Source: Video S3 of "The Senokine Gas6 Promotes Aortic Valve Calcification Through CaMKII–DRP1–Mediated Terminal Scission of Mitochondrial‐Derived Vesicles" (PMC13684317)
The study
The authors work on calcific aortic valve disease. They culture primary human valvular interstitial cells, isolated from non-calcified aortic valves, in pro-osteogenic medium (β-glycerophosphate, ascorbic acid, dexamethasone) as a calcification model. They study mitochondrial shape and mitochondrial-derived vesicles, and test what the secreted protein Gas6 does in these processes.

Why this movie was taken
It belongs to the live-imaging part of the Gas6 loss-of-function experiments. The cell is treated with siRNA against Gas6 and kept in pro-osteogenic medium. Mitochondria are stained with the live dye PKmito Deep Red, shown here in cyan on black; nothing else is labelled. Single panel, a close-up at single-organelle scale, by time-lapse confocal microscopy. Frames are 25 s apart; the printed clock runs from 0 to 575 s. Scale bar 1 µm. Confocal z-stacks were taken for this event, but whether these frames are single planes or projections is not stated.

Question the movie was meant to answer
How does the shape of a mitochondrion change over several minutes in a Gas6-depleted cell under pro-osteogenic conditions?

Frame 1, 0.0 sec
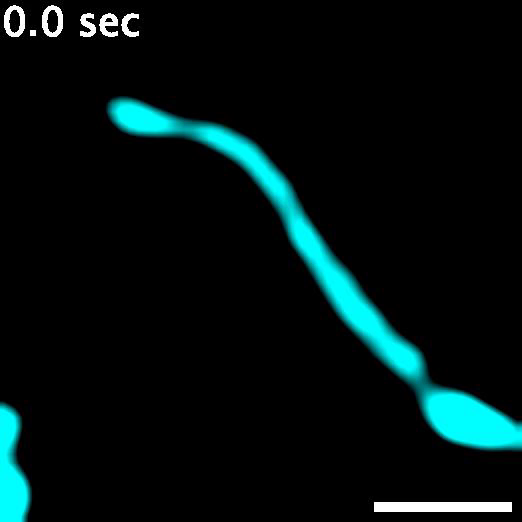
Valvular interstitial cells are the fibroblast-like cells that maintain the aortic valve's matrix, and pro-osteogenic medium pushes them toward a mineralising state. Their mitochondria form tubules that are constantly remodelled. Drp1, aided by ER and actin, constricts and cuts them; mitofusins and OPA1 fuse them; motors pull them along microtubules. Mitochondria can also shed small vesicles that carry selected cargo for disposal or secretion. Gas6, a secreted ligand of TAM receptors such as Axl, has been knocked down here, to ask how a mitochondrion behaves without it.

PKmito Deep Red marks the mitochondrion itself, with accumulation that generally depends on membrane potential, so the retained dye suggests an energised inner membrane; the near-saturated display prevents finer comparison. The organelle begins as a tubule over 3 µm long and only about 0.2 µm wide, close to the optical limit. It ends in a slightly swollen free tip and, at the other end, joins a broader body through a dim, narrow neck. Weaker constrictions lie behind the tip and midway along the shaft. Faint signal still bridges each neck, so no separation is evident. The necks could be prospective fission sites, tension-thinned stretches, early pearling, or, at the broad body, a junction between touching or recently fused mitochondria. Only time can distinguish these.

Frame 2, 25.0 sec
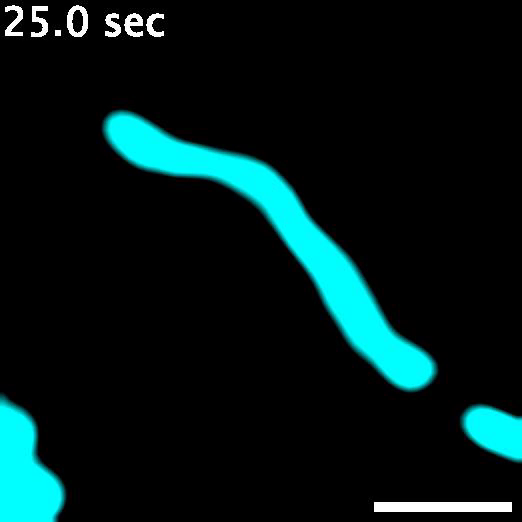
The tubule has separated from the broader body at the dim neck between them. Where faint signal bridged them 25 s ago, a clear gap of about 0.3 µm now lies between two rounded ends. The body's end has drawn back and narrowed, while the tubule's end stayed near its old position. Fission is the likeliest reading, and Drp1-driven scission can finish within such an interval. But without Drp1 or a membrane marker, a pulled-apart thin tether, or partners that only touched, remains possible.

The constrictions behind the tip and midway along the shaft have filled in, so they were not committed cut sites, and sustained pearling is less likely. Loss of tension after the break could relax the tubule, yet it looks about one and a half times as wide at a similar length, which relaxation at constant volume would not produce. Part of this widening is probably a focus or brightness change in the saturated display, as the neighbouring mitochondrion also looks larger. One separation cannot be attributed to Gas6 loss.

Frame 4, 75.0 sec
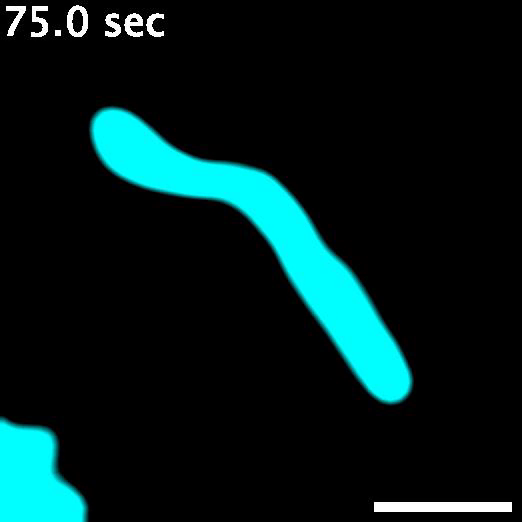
The two mitochondrial pieces have stayed apart, which supports a real break over a neck that was briefly too dim to see. The broader body left the field by 50 s, having drawn back at least another 0.4 µm, and has not returned. Motor pulling along microtubules could do this easily, although movement out of the focal plane would look the same. No refusion is visible.

The remaining piece keeps its length of about 3 µm while thickening in two steps. By 50 s only its original free tip had swollen, from about 0.35 to 0.4 µm across, while the midshaft thinned slightly, which fits a little matrix shifting toward the tip. By 75 s the tip, midshaft and broken half had all widened by a similar 0.05-0.1 µm. Such even thickening could be mild matrix swelling, but a change in focus or brightness in this near-saturated display would look alike and is simpler. The tip tapers smoothly into the shaft, with no new pinch and no budding vesicle. Retained dye suggests that the piece is still energised after the separation.

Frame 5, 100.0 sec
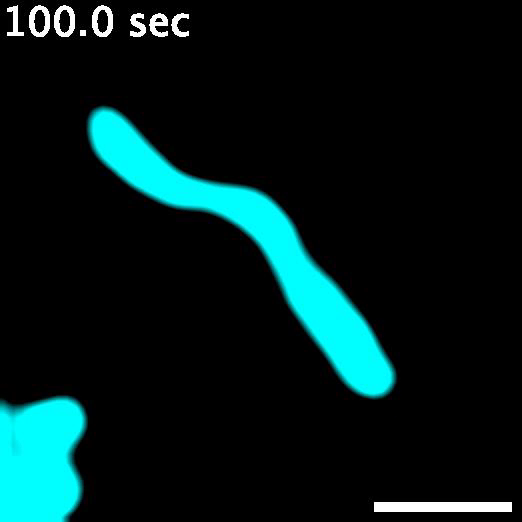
The separated mitochondrion is bending rather than dividing again. Its original free tip thins from about 0.45 to 0.35 µm and the rest of the piece loses a few hundredths of a micrometre, so the thickening at 75 s was not sustained, as expected if it was largely focus or brightness. The half ending at the break remains the thickest part, about 0.4 µm, setting off a shallow waist from the thinner shaft. Matrix may be held toward that end, but a tilt through focus could mimic this. The waist is about 0.25 µm wide and continuously stained, and earlier constrictions refilled, so it is not yet evidence of fission.

The free tip barely moves while the midshaft shifts sideways by about 0.2 µm and the broken end draws inward by about 0.1 µm, with total length near 3 µm. This fits a flexible tubule held near one tip and pushed or pulled elsewhere by cytoskeleton or ER contacts, none of which is labelled. The neighbouring mitochondrial mass extends a rounded lobe about 0.2 µm, showing local motility, but makes no contact.

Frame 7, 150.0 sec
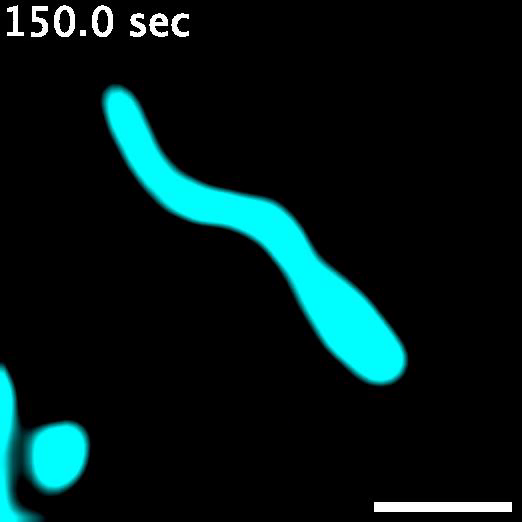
The mitochondrion keeps redistributing its girth without dividing. Its length stays near 2.9 µm while the half ending at the break swells from about 0.37 to 0.46 µm, mostly after 125 s, and the opposite arm thins from about 0.33 to 0.25 µm. Opposite changes at constant length fit matrix shifting toward the thick end better than overall swelling, though tilt through focus could contribute. A constriction of about 0.2 µm behind the thin tip at 125 s has smoothed out, another uncommitted neck, while that arm has straightened and its tip advanced about 0.2 µm.

The neighbouring mass resolves into a rounded body, about 0.4 by 0.5 µm, standing alone at 125 s and linked by dim signal to a larger mitochondrion at 150 s. Most of that mass vanished and partly returned, so out-of-focus movement may hide a connection, and scission is unproven. The body is well above the usual 70-150 nm of mitochondrial-derived vesicles, so a small mitochondrion is likelier. The lobe noted at 100 s may have been this body rather than an extension.

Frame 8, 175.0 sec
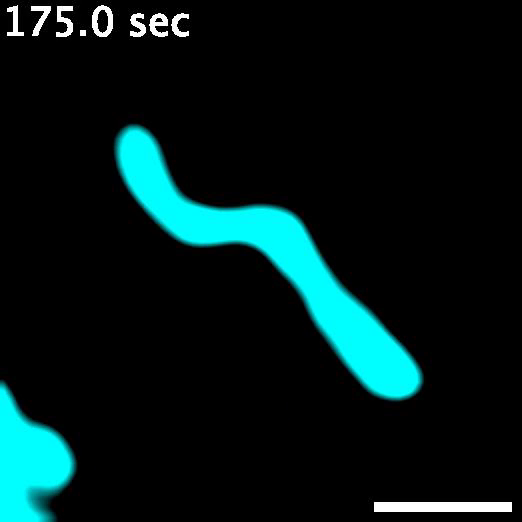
The separated mitochondrion is now sliding broken end first and buckling as it goes. Its original free tip retracts about 0.3 µm, while the broken end advances only about 0.15 µm in the same direction. Contour length stays near 3 µm, so the mismatch is taken up by sharper midshaft bends. A rear push, or a trailing end pulled against a front that resists, would do this; microtubule motors, actin and cytoplasmic flow are all candidates. The free tip is therefore not firmly anchored, contrary to my suggestion at 100 s.

The girth shift partly reverses: the broken end thins from about 0.45 to 0.38 µm and the opposite arm thickens from about 0.25 to 0.3 µm. That fits reversible matrix redistribution, though a changing tilt through focus would look alike. No new neck forms.

The neighbouring rounded body now joins the larger mitochondrion broadly. This favours a lobe that was always connected, but rapid fusion or simple overlap remains possible.

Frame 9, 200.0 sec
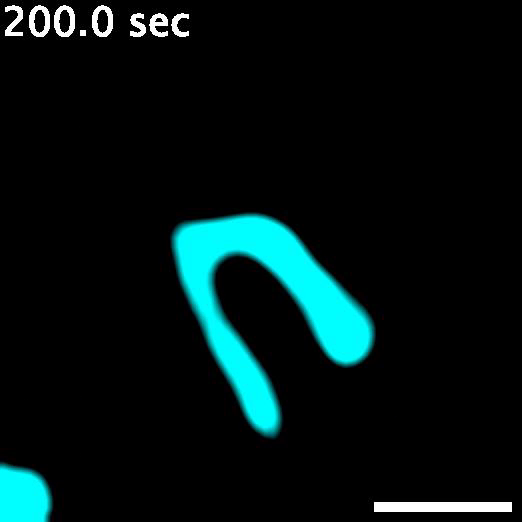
The mitochondrion has folded into a hairpin without dividing, bringing its two ends from about 2.7 µm apart to 0.75 µm apart. Contour length stays near 3 µm, so the simplest reading is that the original free tip swung around a midshaft hinge, travelling roughly 2.4 µm at an average of about 0.1 µm/s. That is well within microtubule-motor speeds, so a motor pulling the tip while the bend is held back is plausible. Alternatively, the old tip retracted as a new tubule was drawn from the bend; the angular outer corner could be its remnant or a pulling point, and 25 s sampling hides which.

The broken end backs up about 0.4 µm, so the broken-end-first slide at 175 s was not sustained transport. The swung arm narrows to about 0.15 µm near the hinge, probably from stretching or bending; stain remains continuous, so fission is not shown. The ends do not touch, so no ring has formed.

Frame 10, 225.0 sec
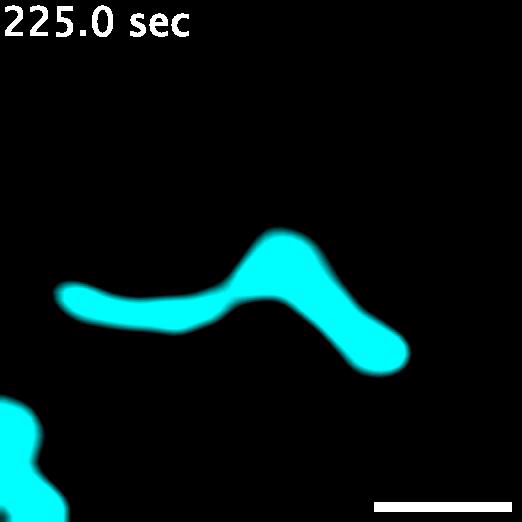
The hairpin has reopened. The mitochondrion unfolded in one interval, taking its ends from under 1 µm back to about 2.5 µm apart, while contour length stayed near 2.8-2.9 µm. The original free tip travels about 1.8 µm and the broken end slides outward about 0.3 µm. Similar lengths in both shapes favour swinging of the same arm over retraction and regrowth, though 25 s sampling cannot exclude the latter. A motor may have released the folded arm, letting it spring back, or cytoskeletal pulling may have reversed. The angular corner is also gone, so it was no lasting attachment or branch.

A neck about 0.15 µm wide still separates the thin arm from the thicker half, but lies about 0.4 µm farther from the free tip. It may have migrated or formed anew at the altered bend. Stain remains continuous, so division is not shown. The neighbouring mitochondrion shows a lobe about 0.5 µm nearer, without contact or fusion.

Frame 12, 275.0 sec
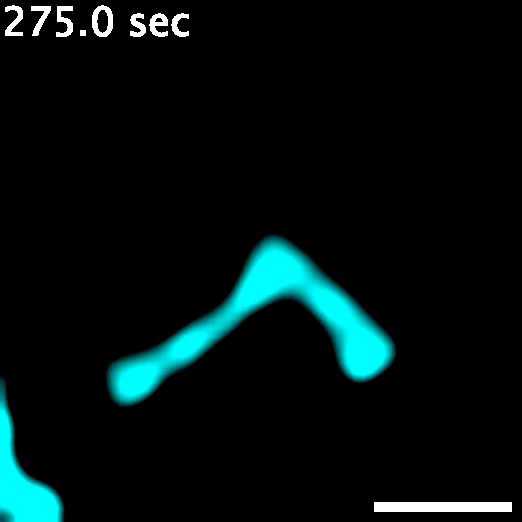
The mitochondrion is drawing into a taut V and becoming beaded without dividing. Its free arm loses its S-curve as the tip swings back about 0.7 µm, fastest after 225-250 s, while the bend and broken end shift only about 0.1 µm. The straight arms and pointed bend suggest pulling at the corner or ends by unlabelled cytoskeleton or ER. Yet contour length falls from about 2.9 to 2.6 µm, so simple stretching cannot explain the thinning; contraction or tilt through focus probably contributes.

The neck by the bend at 225 s had smoothed out by 250 s, another reversible constriction. By 275 s, brighter swellings at both ends, the bend and within each arm are separated by dimmer, continuous necks. This fits early pearling or matrix collecting into nodules, but weaker signal in a near-saturated display could simply expose pre-existing unevenness. The broken end stays bulbous while its arm thins. The neighbouring mitochondrion's lobe withdraws without contact.

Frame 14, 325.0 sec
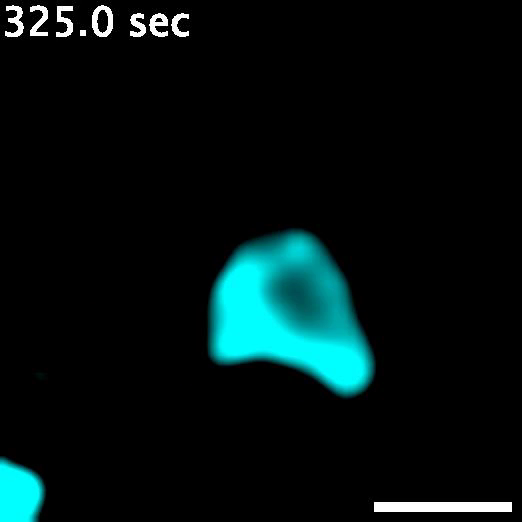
The mitochondrion has collapsed from an open V into a compact body about 1.2 µm across, mostly after 300 s. By then the longer arm had drawn in about 0.2 µm and stain had massed at the bend. The arms had also smoothed, so the beading at 275 s was transient and did not progress to pearling. By 325 s the longer arm is gone, stain fills the former gap between the arms, and the broken end still projects as a short tail. The longer arm probably retracted into, or folded against, a broadened body.

A dim centre about 0.35 µm wide lies over the former bend rather than in the old gap, and it stays well above background. The body is therefore a plate or shallow bowl with a thin middle, not yet a ring, as a three-dimensional reconstruction of the event (Video S4) also suggests. Uncoupled mitochondria elsewhere collapse within minutes into indented discs that look ring-like (PMC5762872), though loss of potential is not shown here.

A faint, diffraction-limited speck appears at 300 s and nearly fades by 325 s. No budding was seen, so a vesicle shed by either mitochondrion, or an out-of-focus fragment of the withdrawing neighbour, remains possible.

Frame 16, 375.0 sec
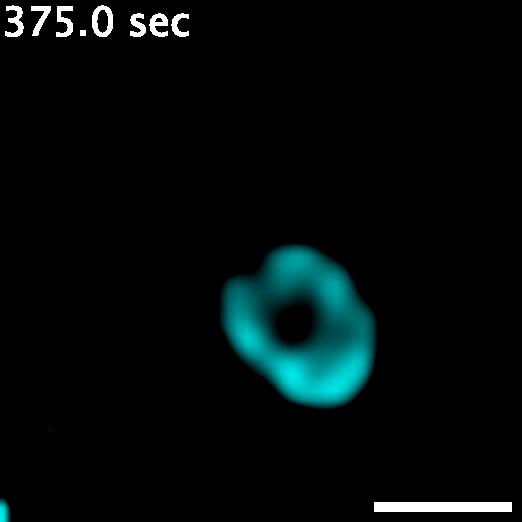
The mitochondrion is becoming a compact donut by opening a hole in its middle. Its outline rounds to about 1.1 by 1.2 µm, mostly by 350 s, when the centre is dim but still stained; by 375 s a central hole about 0.3 µm wide falls to background. That sequence fits thinning and then perforation of a plate-like body at least as well as a tubule curling until its ends meet. In osteoblasts many donuts likewise appear to form by a hole opening in a globular mitochondrion (PMC11371665). A thin floor too dim to display could still close the hole. A notch since 350 s, crossed by dim signal, sits beside the former bend, away from the bright bulge where the broken end had been, so it is not clearly where two ends meet.

The ring has lost nearly half of its PKmito signal since 325 s, yet the visible sliver of neighbour stays bright, so uniform bleaching is unlikely. Partial depolarisation is possible, as are thinning or defocus; remaining dye argues against complete loss of potential. The neighbour largely withdraws. A faint speck brightens at 350 s, then fades; its origin remains unseen.

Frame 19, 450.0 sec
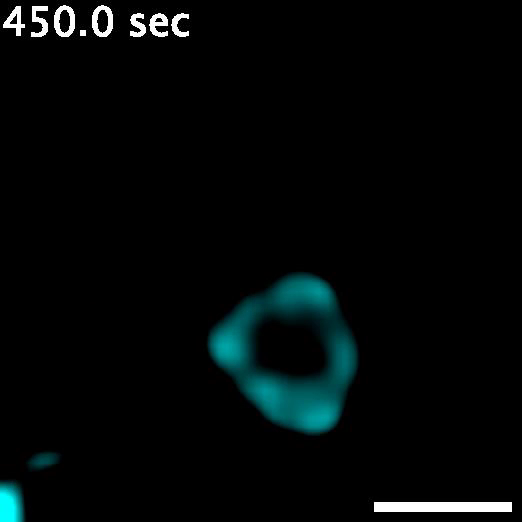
The mitochondrion is opening its donut: the central hole widens from about 0.3 to 0.55 by 0.45 µm, while the outer width stays near 1.1-1.2 µm, so the walls thin rather than the ring expanding. At 425 s a dim strand separates a small second pit from the main hole; by 450 s this view shows one hole. A thin fold or sheet inside the ring may have cleared or left the focal plane; the reconstruction of the event (Video S4), which shows more of the body, has two pits at 425 s and smaller openings than this view. The widening may thus partly reflect dim inner walls dropping out of the display.

The notch fills at 400 s, partly reappears at 425 s and is bridged by dim continuous stain at 450 s, as expected of a thin stretch of wall; joined ends remain possible. Stain gathers at the corners with thinner walls between, resembling the earlier reversible beading.

Total PKmito signal keeps falling, to about half its 375 s level by 450 s. One wall segment brightens at 400 s, but the ring as a whole does not recover, so that is local redistribution or focus. Partial depolarisation, thinning and defocus all remain possible. The speck reappears at 400 and 450 s near its earlier site, fitting a small fragment or a neighbour's tip crossing focus. No budding is seen.

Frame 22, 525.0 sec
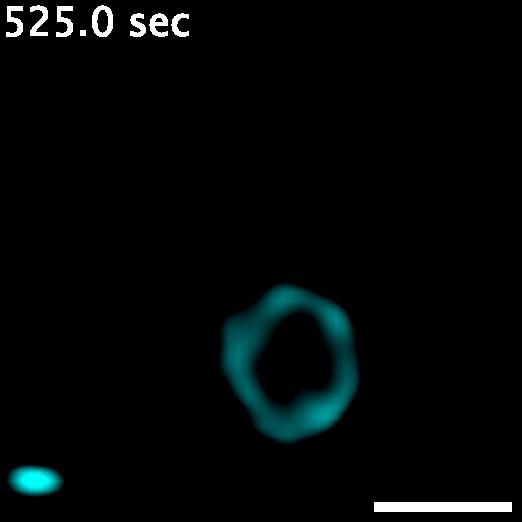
The mitochondrion ends this interval as a thin-walled ring, but it does not get there steadily. At 475 s dim stained strands cross the interior and divide the hole into smaller pits, so any inner fold had not fully cleared by 450 s. A shallow cup, or a plate with several thin spots, moving through focus fits better than a simple, flat donut. At 500 s the wall shows a gap of about 0.25 µm at the site of the earlier notch, and is very dim beside a bead on the opposite side, yet by 525 s stain is continuous again. A reconstruction of the event (Video S4) is notched but unbroken at the step matching 500 s, so a thin, dim stretch of wall leaving focus is likelier than fission and refusion. The visible hole is now about 0.6 by 0.7 µm within a similar outline, with walls near 0.2 µm, although the reconstruction keeps broader walls and smaller openings.

The speck becomes a strongly stained body about 0.4 by 0.2 µm as the neighbour's visible edge disappears. This favours a small mitochondrion or the neighbour's tip over a vesicle from the dimmer ring.

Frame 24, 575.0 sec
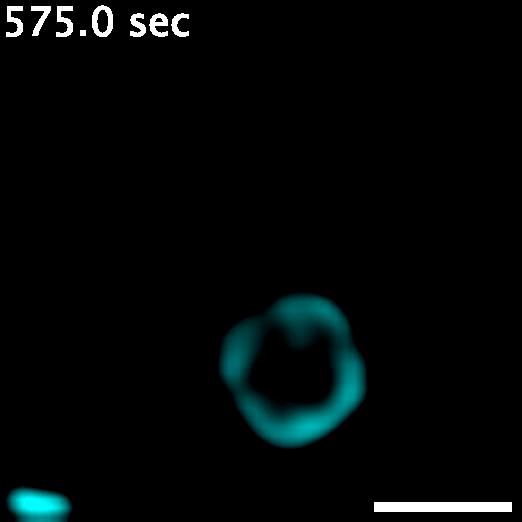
The mitochondrion remains a ring whose visible wall is still unstable. At 550 s the wall opens by about 0.3 µm, leaving a blunt-ended C whose one end looks like a tubule tip. By 575 s the end facing it is joined again by a dim, notched bridge. This second opening falls at the same site as that at 500 s and the earlier notch, so one stretch of wall is persistently thin or weakly joined. Loosely abutting ends would behave this way, but the reconstruction of the event (Video S4) stays closed at the matching step, which favours a thin segment dropping below the display. Lasting fusion is unproven.

A short segment beside the gap stays pinched at its other end, but stain is continuous there, and earlier necks all refilled. A faint inward fold, about 0.15 µm, again suggests a three-dimensional wall. The ring retains dye but is dimmer than its neighbour, so partial depolarisation remains possible.

The neighbouring body now shows a stem running out of the field, so it is most likely a mitochondrial tip, not a vesicle. No budding was seen. This one Gas6-depleted cell went from tubule to ring, which alone cannot assign the cause to Gas6 loss.

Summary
Mitochondria in valvular interstitial cells are tubules whose shape reflects the balance of fission, fusion and cytoskeletal pulling. PKmito Deep Red shows one of them here. At 0 s it is a thin tubule more than 3 µm long, joined to a broader body by a dim neck. By 25 s the two had separated, probably by fission, and no rejoining was seen. The freed piece then bent and shifted its girth at nearly constant length. It folded into a hairpin at 200 s, reopened at 225 s, and drew into a beaded V at 275 s. Motors or membrane contacts probably moved it, but none is labelled. Between 300 and 325 s it collapsed into a compact plate or shallow bowl with a dim but stained centre, and a hole opened there by 375 s. The visible hole then widened to about 0.6-0.7 µm while the outer width changed little. Apparent wall gaps at 500, 550 and 600 s were bridged again by 525, 575 and 625 s, leaving a thin, dim ring when the movie ends at 625 s. No vesicle budding was seen.

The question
The movie answers the descriptive question clearly at the level of overall shape. In about ten minutes, a mitochondrion in a Gas6-depleted cell goes from a tubule (0 s), through separation (25 s) and reversible bending (100-275 s), to a ring-like form (375-625 s). The mechanism is answered only partly. Fission is the likeliest reading of 0-25 s. The ring could come from curling and joining of ends, but the centre was stained at 325 and 350 s before it opened, so perforation of a plate-like body, as described in osteoblasts (PMC11371665), is at least as likely. A cup is also possible: uncoupled mitochondria elsewhere form indented discs that look like rings (PMC5762872). The reconstruction of this event (Video S4) keeps a closed outline at the steps matching 500 and 550 s, so those gaps are probably dim wall rather than breaks. A control-siRNA cell in the same medium also contains a donut (Video S5), so the form alone is not specific to Gas6 loss. Assigning a cause needs matched controls, Gas6 rescue and counts of how often tubules become rings.

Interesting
1. The mitochondrion collapsed only after it separated, with a reversible hairpin at 200 s before the lasting change. Detachment may free an end and relieve tension, permitting folding. The order is clear; the causal link is a guess. Laser-cutting tubules, with microtubules labelled or depolymerised, would test it.

2. Several necks refilled without division (25, 150 and 250 s), and the ring's wall gaps closed too, recurring at one site, so neither constriction nor a gap predicted lasting scission. I am fairly confident of this, although focus changes may mimic some of them. Co-imaging Drp1, ER and a matrix protein in fast z-stacks would show whether fission machinery assembled. Photoactivating matrix GFP on one side of the recurring gap would test whether the matrix is continuous across it.

3. The ring lost nearly half of its PKmito signal between 325 and 375 s and most of the rest by 625 s, without a real recovery, while its neighbour was still bright at 575 s. Partial depolarisation is possible, but wall thinning, defocus and bleaching are plausible, so confidence is low. This dye's fluorescence lifetime lengthens as potential falls (PMC12700901), so lifetime imaging in z-stacks would separate these better than intensity.

